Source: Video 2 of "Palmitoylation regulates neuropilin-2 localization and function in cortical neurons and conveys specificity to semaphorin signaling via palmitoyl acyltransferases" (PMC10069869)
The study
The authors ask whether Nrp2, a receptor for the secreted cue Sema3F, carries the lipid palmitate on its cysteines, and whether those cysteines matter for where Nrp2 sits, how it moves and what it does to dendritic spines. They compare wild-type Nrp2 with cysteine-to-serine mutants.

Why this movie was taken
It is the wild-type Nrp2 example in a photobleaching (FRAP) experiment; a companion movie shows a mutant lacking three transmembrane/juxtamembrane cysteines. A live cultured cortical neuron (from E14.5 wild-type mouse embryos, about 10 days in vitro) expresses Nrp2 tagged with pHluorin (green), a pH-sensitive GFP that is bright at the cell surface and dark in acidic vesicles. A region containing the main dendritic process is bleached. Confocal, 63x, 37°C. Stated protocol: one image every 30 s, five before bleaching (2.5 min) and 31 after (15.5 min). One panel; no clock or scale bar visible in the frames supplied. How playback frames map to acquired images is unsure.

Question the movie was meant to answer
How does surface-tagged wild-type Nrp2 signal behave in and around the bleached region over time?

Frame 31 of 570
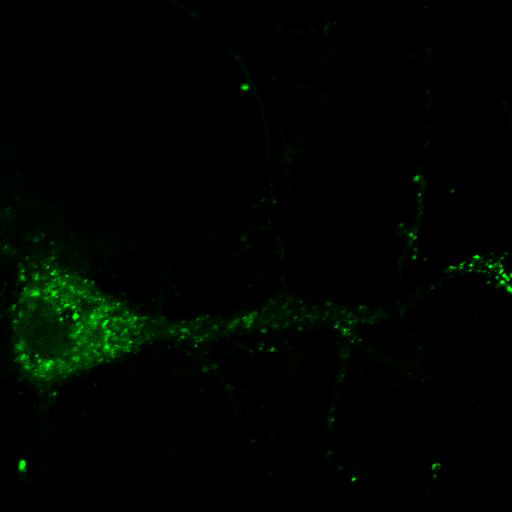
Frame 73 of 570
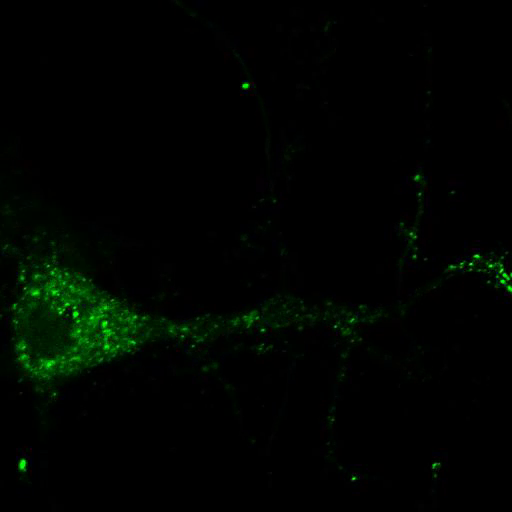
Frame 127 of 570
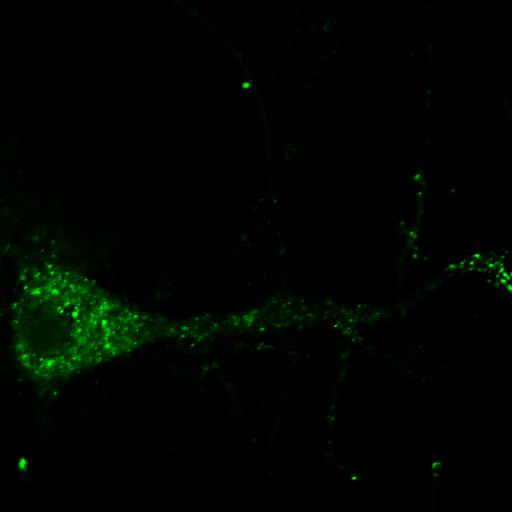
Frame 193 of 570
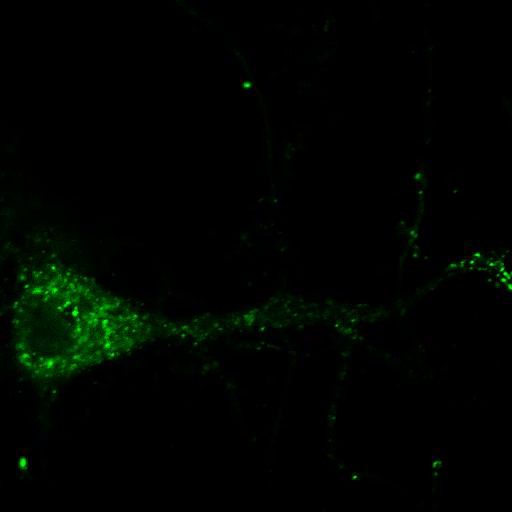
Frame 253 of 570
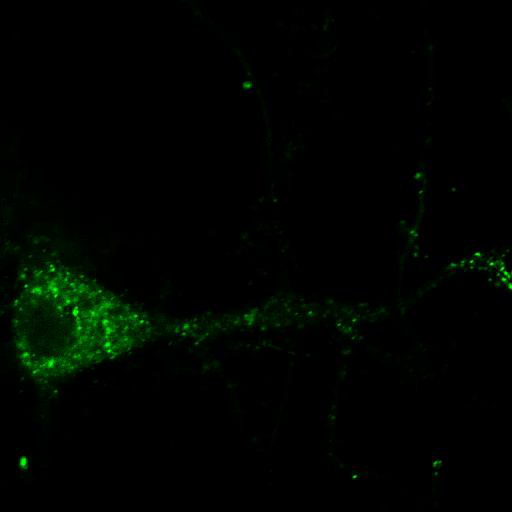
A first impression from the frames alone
Dense Nrp2 clusters next to the gap barely feed it and keep an abrupt edge to the end. The frames show bright clusters with a stable arrangement stopping sharply at the bleached stretch from frame 31 to 565. A thin, faint film crosses the gap and no dense clusters reform. Free lateral diffusion should refill the ends first and soften the border. Inference: most receptor in these clusters is retained, by a scaffold, endocytic site, lipid patch or adhesion to the substrate, so the bleach border keeps a lasting record of where receptors were. The long gap and progressive dimming of the reference clusters limit any estimate of an immobile fraction.

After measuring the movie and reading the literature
Nrp2 clusters stay put beside a bleached gap
In the one normal-receptor neuron filmed, bright Nrp2 clusters at the far edge of a bleached gap mostly stay in place, no bright cluster reforms in the gap and the edge stays sharp to the end, which fits most of the receptor there being held in place, by means the film cannot show.

A receptor drifting freely in the membrane should wash into a bleached stretch from its ends and blur them. In the one wild-type cell filmed, that is not seen at the one border that can be measured.

The movie holds 95 images, each repeated six times, with the bleach after image 5. The gap is about 73 px, near 9 um by the Fig 3E scale bar. At its far end, 13 of 14 clusters have a cluster in the same place at the end, or 9 of 14 under a stricter threshold, against 10-14% by chance. Ten clusters lay in the gap before the bleach; none or one, depending on threshold, is found at the end. The border starts 2.2-2.9 px wide and ends 1.4-3.7 px wide depending on the band measured, with no consistent broadening.

Would mixing have been seen? A simulated, fully mobile receptor with D of 0.001 um2/s gives 10-15 px in the same fit; Nrp1 in COS7 cells moves at least 20 times faster and is 60-70% mobile. A two-pool fit puts the mobile part near 11-12%. Direct estimates of refilling are 8-10% with neurite references but 1-4% with the shaft, soma or no correction, so the amount is uncertain and the smallness is not.

Some results pull the other way. Clusters nearest the border kept 0.58 of their signal against 0.66 farther away, not significant, so some export is possible. Dimming of clusters (0.68) matches side branches (0.62-0.63), but the soma does not dim, so one bleaching correction does not fit the whole cell.

In the single mutant cell the edge contrast falls from 0.60 to 0.30. Yet only 5 of 9 stretches in its gap regain half or more, and three regain 14% or less. That cell moves and starts at lower contrast, so the pair illustrates a difference and cannot establish one.

Seen: clusters, edge and gap. Inferred: most receptor here is held. Untested: surface location, which needs an acid quench, and the cause, whether scaffold, oligomer, coated pit, lipid patch or adhesion.

The paper already reports the central point: less recovery for wild type (Rmax 0.446, 7 neurons) than mutant (0.582, 8 neurons), with the dark gap beside clusters visible in Fig 3E. Immobile receptor fractions are well known. What remains new is the border and cluster measurement in one cell: a modest, spatial restatement.

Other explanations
1. Clusters are not continuous surface membrane of this dendrite (non-acidic internal compartments, membrane fragments, deposits on the glass). For: clusters extend beyond the red dendrite in Fig 3E; bright spots lie off the cell. Against: they follow the dendrite. Untested, about 15%.
2. Slow but free diffusion across a long gap. Against: an edge softens whatever the gap length; 10-15 px simulated at 0.001 um2/s versus 1.4-3.7 px seen. Under 3%.
3. Display, drift or codec artefact. For: weak film may be clipped to black. Against: about 5 px of drift was registered, and the ratio analysis, applied after each movie's own registration, finds refilling in TCS. Under 5%.
4. Photodamage fixing the bleached stretch. It cannot explain the unbleached clusters staying; TCS partly refills, but in another cell. Under 5%.
5. Retention depends on the cysteines. Supported by the paper's 7 WT versus 8 TCS neurons; the two example cells cannot show it, as 3 of 9 mutant stretches also stay dark and the mutant edge began at lower contrast (0.60 versus 0.88).
6. Scaffold, homo-oligomer, endocytic site, lipid patch or adhesion: not separable. Weaker homo-oligomer binding of TCS in Fig 3-supp 4 (n = 2 experiments, HEK293T) makes oligomers one candidate.

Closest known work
Nearest: PMC10069869 (source, opened): low WT recovery beside clusters is already shown and measured over the whole ROI. Left as new: border width over time, cluster persistence count and a limit on exchange, in one cell.
PMC10799020 (opened): Nrp1 in COS7, 60-70% mobile, D 2-3.6e-2 um2/s; attributes immobile receptor to cytoskeleton, matrix or coated pits. Different receptor, cell and method.
PMC8350011 (opened): Nrp1 in COS-7, D 0.26 um2/s, possible multimers; no Nrp2 mobility in the passages read.
PMC8143022 (opened): pHluorin-type-tagged AMPA receptors have an immobile synaptic fraction in vivo; same kind of behaviour, different receptor and site.
PMC6393405 (opened): no FRAP or mobility text found.
PMC7152780 (LYVE-1), PMC2893160 (ICAM-1): search openings only.

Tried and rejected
Diffusion estimate from border growth: dropped, because growth changes sign with band width. D of the mobile film: fit nearly flat. Proximal WT border: too dim. TCS border width: late fits lock onto a step between clumps (0.6-1.4 px), so contrast was used. TCS positions below about 100 px: spoiled by movement; regains above 1 at the two outer stretches (1.17, 1.13) show the reference is imperfect there. Ends-first refilling of the WT gap: gains of 0.03-0.10 with no clear gradient. Video 1 persistence: correlation 0.82 to 0.62, unknown time scale, no bleach.

